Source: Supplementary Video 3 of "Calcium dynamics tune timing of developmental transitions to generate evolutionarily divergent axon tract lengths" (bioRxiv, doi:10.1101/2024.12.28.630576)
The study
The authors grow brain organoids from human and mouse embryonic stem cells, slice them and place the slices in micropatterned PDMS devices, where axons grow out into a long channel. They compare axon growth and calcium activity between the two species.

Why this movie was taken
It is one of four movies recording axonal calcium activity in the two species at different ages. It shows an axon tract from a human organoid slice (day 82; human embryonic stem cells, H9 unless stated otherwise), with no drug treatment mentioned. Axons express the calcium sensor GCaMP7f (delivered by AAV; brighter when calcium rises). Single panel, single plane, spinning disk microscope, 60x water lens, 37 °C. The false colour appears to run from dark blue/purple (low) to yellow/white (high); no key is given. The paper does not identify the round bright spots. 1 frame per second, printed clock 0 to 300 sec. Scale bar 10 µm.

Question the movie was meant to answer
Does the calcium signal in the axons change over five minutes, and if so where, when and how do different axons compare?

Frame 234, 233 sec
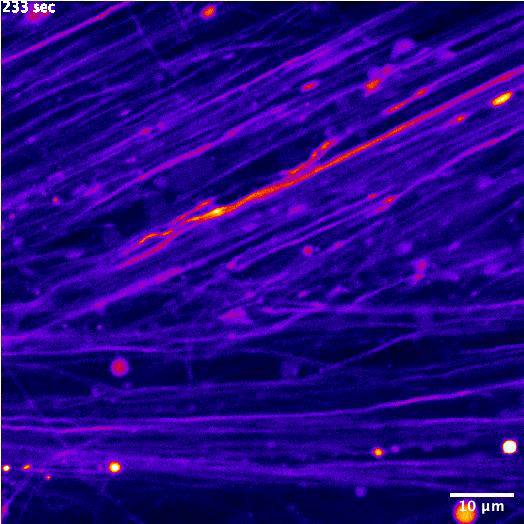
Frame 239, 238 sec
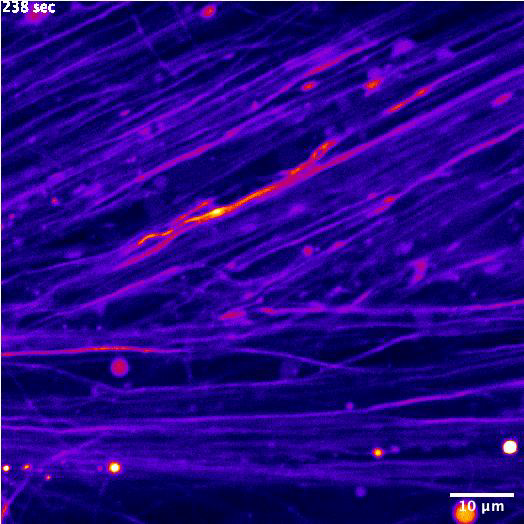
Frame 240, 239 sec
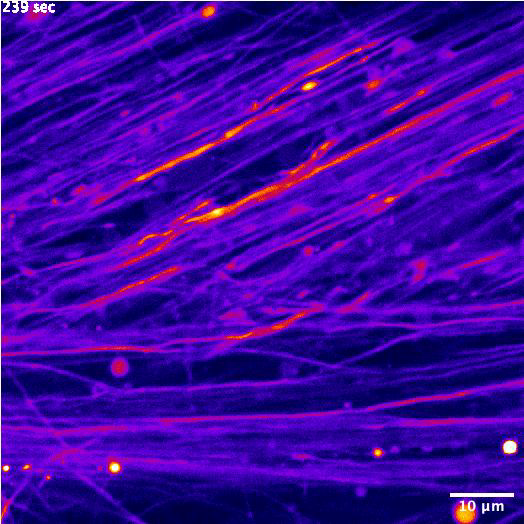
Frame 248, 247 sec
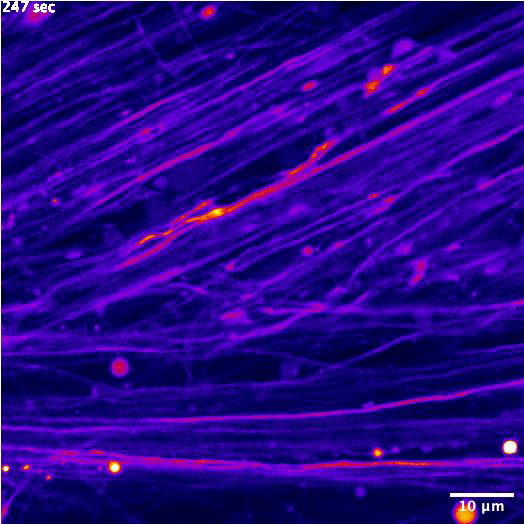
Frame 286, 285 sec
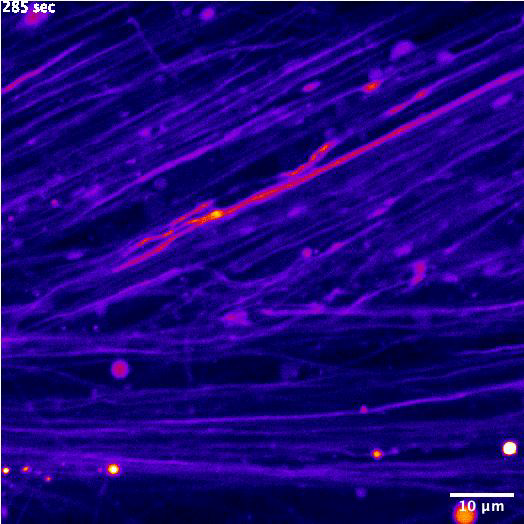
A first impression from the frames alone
A small bright particle appears to land on an axon and then move back and forth along it. The notes do not mention this. At 231 sec a round spot under about 1 µm sits a couple of micrometres off the axon. By 238 sec a spot touches the axon, and it is still on it at 291 sec. Between sampled frames it shifts in both directions over about 4 µm: one way by 248 sec, back at 265, forward at 274 to 282, back again by 285 to 291. It is not clear at 300 sec. It stays bright after the axon's burst calcium has cleared, so it is not simply a varicosity following axonal calcium. Extracellular vesicles are known from other work to move along neurite surfaces, and bidirectional axonal cargo is also well known. A sensor-filled vesicle or axonal fragment surfing on the outside, or an organelle inside, would both be interesting. A loosely tethered piece of debris is the dull option.

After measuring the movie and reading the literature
Drifting bright particle lingers beside one axon
One fluorescent particle about one micrometre wide stayed on the outer side of a human axon for nearly a minute, jittering back and forth with no detectable preferred direction, then drifted out of view.

What is missing comes first: nothing here identifies the particle, and one plane at one frame per second cannot separate binding from trapping. It is one event on one axon.

The sighting itself is real. A spot about 0.9-1.1 µm across lies beside the gently rising axon and is found in 59 of 59 frames, clock 237 to 295. It covers about 4.6 µm, moving right, hovering, then returning left. It lifts off and fades at 294-295 s, so the first reader lost it by 300 s. The landing is not seen: a spot is in the gap at 231 s, then nothing for five frames, then one by the axon.

The particle is outside the axon. Its centre lies on one side of the line in 98% of frames, on average 0.76 µm away, and its excess brightness does not rise with the axon's. Motion along the axon looks like thermal jitter: no net drift, no memory between steps, as many reversals as coin tosses, and spread growing in proportion to time. Motion across is confined. A simulated free particle stays this close for 58 s in 1% of runs or fewer at the measured diffusion rate, so something holds it near.

Several measurements limit that reading. Power tests show that surfing at the published mean speed of 0.126 µm/s would be missed about nine times in ten, so slow surfing is not excluded; sustained runs at 0.55 µm/s would be caught in 64-84% of trials. One 4.4 µm return stroke in 8 s is borderline (p 0.03 to 0.06). A calmer middle phase does not survive allowance for choosing it (p=0.15). The slowing relative to free particles in the same gap is suggestive only: 0.14 against 0.29 µm²/s with overlapping intervals and 16 free steps.

Other spots wander in this gap at 15-30 and 67-98 s, one touching a second axon for about 5 s. Free particles also appear in the mouse day 19 movie, while prolonged axon-following appears in 0 of 4 other movies, three of them weak tests.

The figure for this experiment and four others, with text searches, show nothing on mobile particles. Large vesicles placed on rodent neurites travel back and forth, and some only jitter on a tether (PMC8275823). What remains new is a single unplanned example on a human organoid axon. Interest is low; membrane dye, volumes at 5-10 Hz and many particles would be needed.

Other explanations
1. Slow or intermittent driven surfing of a large extracellular vesicle along the surface (about 20%). For: size, the 4.4 µm stroke at about 0.55 µm/s, a quieter middle phase. Against: no velocity memory or bias overall; stroke borderline and chosen after looking, and faster than the 0.011-0.412 µm/s of PMC8275823. Running at the mean speed there, 0.126 µm/s, would be missed about 9 times in 10; sustained runs near 0.5 µm/s would more likely than not have been caught.
2. Trapped in a fluid pocket or by unlabelled matrix or fibres without binding (inside the 70%; cannot be separated).
3. Cargo or varicosity inside the axon (about 2%). Against: centre off the line in nearly all frames; it leaves. It crosses the line once, at 288 s.
4. Several unrelated particles (about 5% for 237-295 s). Against: one gap-free track and one spot per panel; a swap within the 1 s between frames cannot be excluded. The 231 to 237 s link is more doubtful.
5. Drift or compression artefact (under 1%): drift slow against 0.5 µm steps.
6. Axon calcium signal (under 1%): excess brightness against axon signal r=-0.49, partly a background effect.

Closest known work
Nearest: PMC8275823 (opened, passages). Astrocyte large extracellular vesicles placed on rodent neurons by optical tweezers. Same: particles up to 1 µm outside neurites, back-and-forth travel, and a 'static' class with Brownian motion restrained by a tether (mean radial displacement 1.8 +/- 1.1 µm). Differs: identified vesicles, placed by laser, 135 of 209 directional. Left as new here: only that one unidentified, unplaced particle does something similar on a human organoid axon.
PMC9818402 (review, opened, passages): large vesicles move on the neuron surface; direct in vivo proof lacking.
PMC10243901 (opened, passages): microglial vesicles with amyloid; cites axon-surface motion; measures circuit and memory effects.
PMC11710774 (not opened; abstract): microglial vesicles moving along axons.

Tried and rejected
Fast directed transport: not supported, with fair power only from about 0.4-0.55 µm/s upward; slow surfing is not rejected. Free diffusion past a wall: unlikely by simulation. Clear tethering in the middle phase: not kept, p=0.15 after allowing for window choice. A firm claim that it is slower than free particles: not kept, intervals overlap slightly. Burst link: spot present at 237 s, before the 239 s burst; brightness does not follow the axon. Automatic search for moving spots finds the known episodes and the Video 4 particles but also many axon flashes, so negatives in Videos 1, 2 and 5 are weak. The first map gave no picture and was redone.

